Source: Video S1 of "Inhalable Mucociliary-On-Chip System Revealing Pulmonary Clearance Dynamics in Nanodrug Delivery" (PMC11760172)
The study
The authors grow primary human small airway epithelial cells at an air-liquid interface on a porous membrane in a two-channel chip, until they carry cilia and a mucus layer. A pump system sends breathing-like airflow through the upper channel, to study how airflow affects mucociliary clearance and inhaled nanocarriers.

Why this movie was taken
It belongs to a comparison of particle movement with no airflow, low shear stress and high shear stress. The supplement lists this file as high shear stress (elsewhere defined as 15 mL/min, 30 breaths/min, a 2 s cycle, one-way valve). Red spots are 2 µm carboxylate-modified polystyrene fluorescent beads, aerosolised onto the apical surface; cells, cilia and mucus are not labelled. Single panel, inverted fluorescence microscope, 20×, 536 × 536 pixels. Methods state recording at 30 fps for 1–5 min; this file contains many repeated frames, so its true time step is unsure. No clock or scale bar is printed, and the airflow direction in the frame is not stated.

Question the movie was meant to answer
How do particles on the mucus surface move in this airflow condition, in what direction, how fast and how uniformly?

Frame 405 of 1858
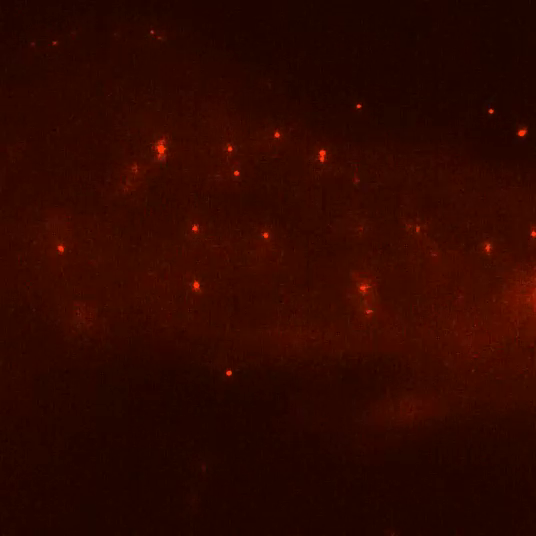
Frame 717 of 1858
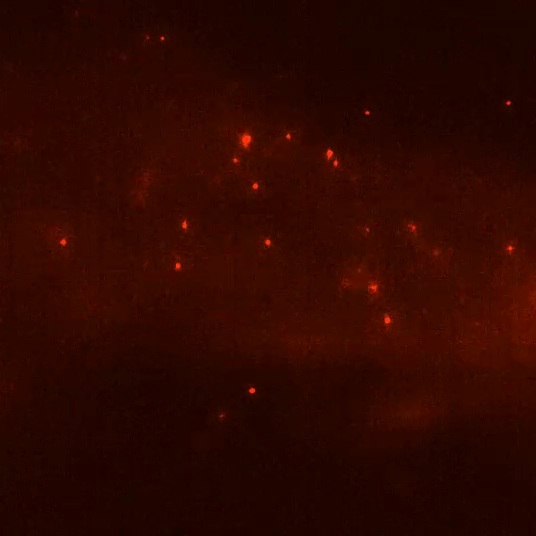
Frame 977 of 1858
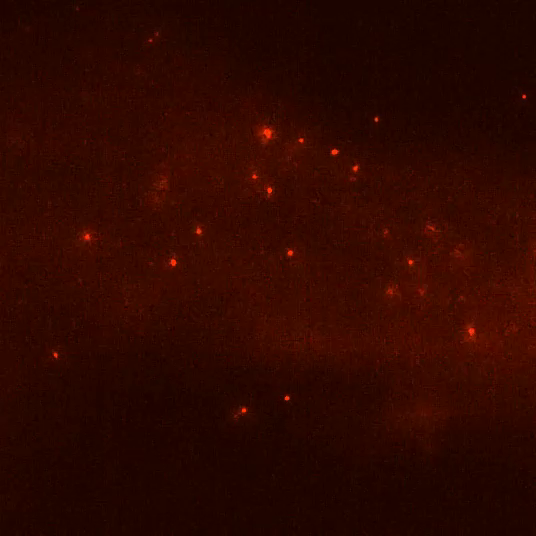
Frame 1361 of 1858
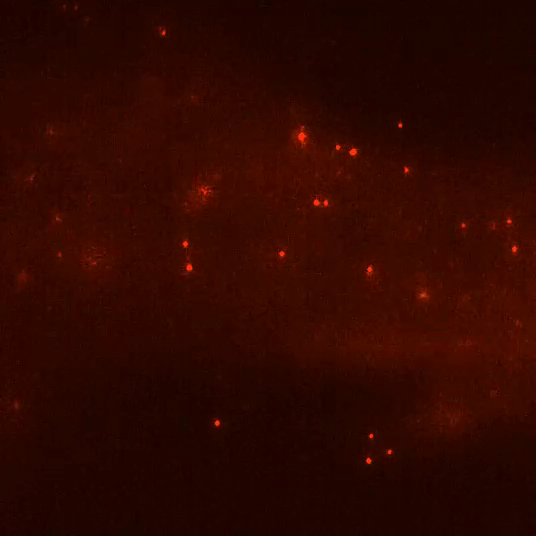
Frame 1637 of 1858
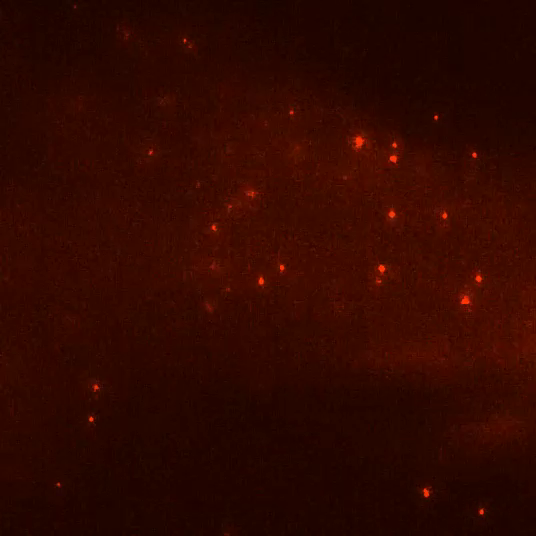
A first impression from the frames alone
Net creep speeds up two- to threefold while the swing does not grow. Seen, by rough reading at nearly matched points of the return: the slow upper-margin bead gains about 1% of the field over two cycles at frames 425-584 but about 2.5% at 1591-1750. A neighbour nearer the centre goes from about 2% to about 4.5%, and a mid-band bead from under 1% to about 4%. The upper-margin bead's swing stays at a few percent of the field throughout. This goes against the summary's steady fraction kept per push. Inference: the retained share of each push rises, as expected if repeated shear breaks mucin crosslinks (fatigue or thixotropy), if the layer hydrates, or if shear-evoked ATP release speeds cilia. That last response is known in airway cultures but is not shown here. A rising mean airflow or movement into faster regions are alternatives. If real, breathing itself could gradually loosen mucus.

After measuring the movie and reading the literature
Uneven air pulses set bead creep on mucus
Beads on airway mucus gain more ground late in the movie than in one slow early stretch, but from breath to breath the gain follows how hard that push was in all 10 beads tested, and only one bead clearly speeds up over the whole movie, so breathing is not shown to loosen mucus.

What could not be tested comes first: airflow was not recorded with this movie, and there was no other movie, rest pause or ATP block. The result concerns one movie.

The reader proposed that beads on airway mucus keep a growing share of each breathing push, as if breathing loosened the mucus. Kymographs show a saw-tooth: each pulse throws beads rightward, they recoil, and a little ground is kept. I located 24 pushes, linked beads at rest before each, and traced each recoil back to its peak.

The reader's end points are real in 4 of 4 beads: for example 1.0% then 2.3% of the field per two cycles for the upper-margin bead. But the early window is a trough. Measured from the first cycle, only one of the four, bead 0, doubles, and only 1 of 10 beads has a clear raw rise. The upper-margin bead's push also grew between the windows, from 37.8 to 48.2 px.

From one breath to the next, net gain follows push size measured from other beads in 10 of 10 beads (r=0.77-0.97). This test is blind to slow trends. Pooled over nine beads, push strength raises the variance explained from 28% to 77%, and the remaining time term includes zero. An injected doubling is recovered.

Some results go the other way. At matched push, 2 of 10 beads still rise, including the upper-margin bead, although not when its own push is used. A fixed index also leaves it rising (0.15±0.04). Weak pushes keep more with time in 3 of 5 long tracks, and strong pushes in 2 of 5. A pooled model with position gives a positive time term. One bead falls. A modest loosening is therefore possible; a general two- to threefold one is not supported.

Bead 0 is an exception: its recoil shrinks late, it steps sideways, and its kept share then falls back, while its neighbours do not change in this way. I infer a local event.

The paper shows unequal path-length peaks and uneven air pulses but no kept distance per breath. Its ciliary beat differences are not significant, yet the high-shear bar is highest, so this does not rule out faster cilia. A 2026 study already reports push, recoil and a more-than-proportional gain with airflow. What is left is the same dependence within natural breath-to-breath scatter.

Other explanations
1. Progressive loosening, hydration or faster cilia. FOR: weak-push share over cycles 1-5, 6-11, 12-23 rises in 3 of 5 long tracks: upper-margin 0.08, 0.13, 0.16; bead 7 0.06, 0.11, 0.13; bead 0 0.12, 0.16, 0.21; residual slopes above. AGAINST: bead 1 0.11, 0.10, 0.09 and bead 2 -0.01, 0.10, 0.02 do not rise steadily; only two weak pushes exist early; bead 3 falls (-0.37±0.07 own push, -0.19±0.09 others'); strong pushes mostly unchanged. Fig S4 CBF is 'ns', but the HSS bar is the highest (about 7.5 vs 5 Hz), so faster cilia are not excluded. As main cause 7%; as a modest addition 25%.

2. Beads moving into faster or slower places. FOR: bead 17's swing grows about 22 to 43 px, bead 7's shrinks; position and time cannot be separated well. AGAINST as general cause: alternate-breath changes occur with little change of place. Contributor 25%.

3. Local event at bead 0: recoil 12.8 px early, 7.1 late; share 0.8-0.9 at cycles 20-21, then 0.34, with a sideways step from y=153 to 158-161; near beads keep 0.15-0.29. One bead of one; adhesion, release or local flow untested. 65% for this bead.

4. Carry-over from the previous push: coefficient -0.08, CI -0.18 to -0.01; with position the CI reaches zero. Minor.

5. Stage drift, phase error, mislinking: contradicted by four near-stationary tracks and marked crops. Under 5%.

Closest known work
PMC13178651 (opened, passages), JCI 2026, nearest. Same: beads in mucus on airway cultures, air pulse, elastic recoil, net displacement as the difference; net displacement more than proportional to airflow (7.5-fold from 1 to 5 m/s), attributed to shear-thinning. Differs: controlled single pulses. Left as new: the same steep dependence in natural breath-to-breath scatter of one repeated-pulse movie; no time trend over repeated pulses appears in the passages read.
PMC11760172 (source, opened in passages): no net share per breath.
PMC6034335 (opened, passages): review; cyclic compressive stress and ATP may regulate liquid volume and transport; repeated forced expirations did not affect bronchial clearance in a study it cites.
PMC8619720 (opened, passages): sputum yield stress; no airflow or bead creep in those passages.
PMC3891320, PMC8151306, PMC10339259: search results only, not opened.

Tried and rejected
Forward nearest-neighbour tracking failed on the fast pushes; replaced by linking at rest frames and backward tracking through the recoil. Four rest frames (cycles 0, 1, 3, 20) were reset by hand by 1-3 kept frames. Net/push alone was not relied on because its terms share a start point; indices from other beads were used. The leave-one-out index changes bead membership and drifts as beads move, so fixed-index and first-difference tests were added; the fixed index left a positive trend in the upper-margin bead. The earlier statement that weak pushes keep 'a tenth or less' throughout was too strong (up to 0.16 in the upper-margin bead, 0.21 in bead 0, 0.34 in bead 3) and is withdrawn. Only every fourth file frame is available, so peaks and rest points carry about 4 file frames of phase error.

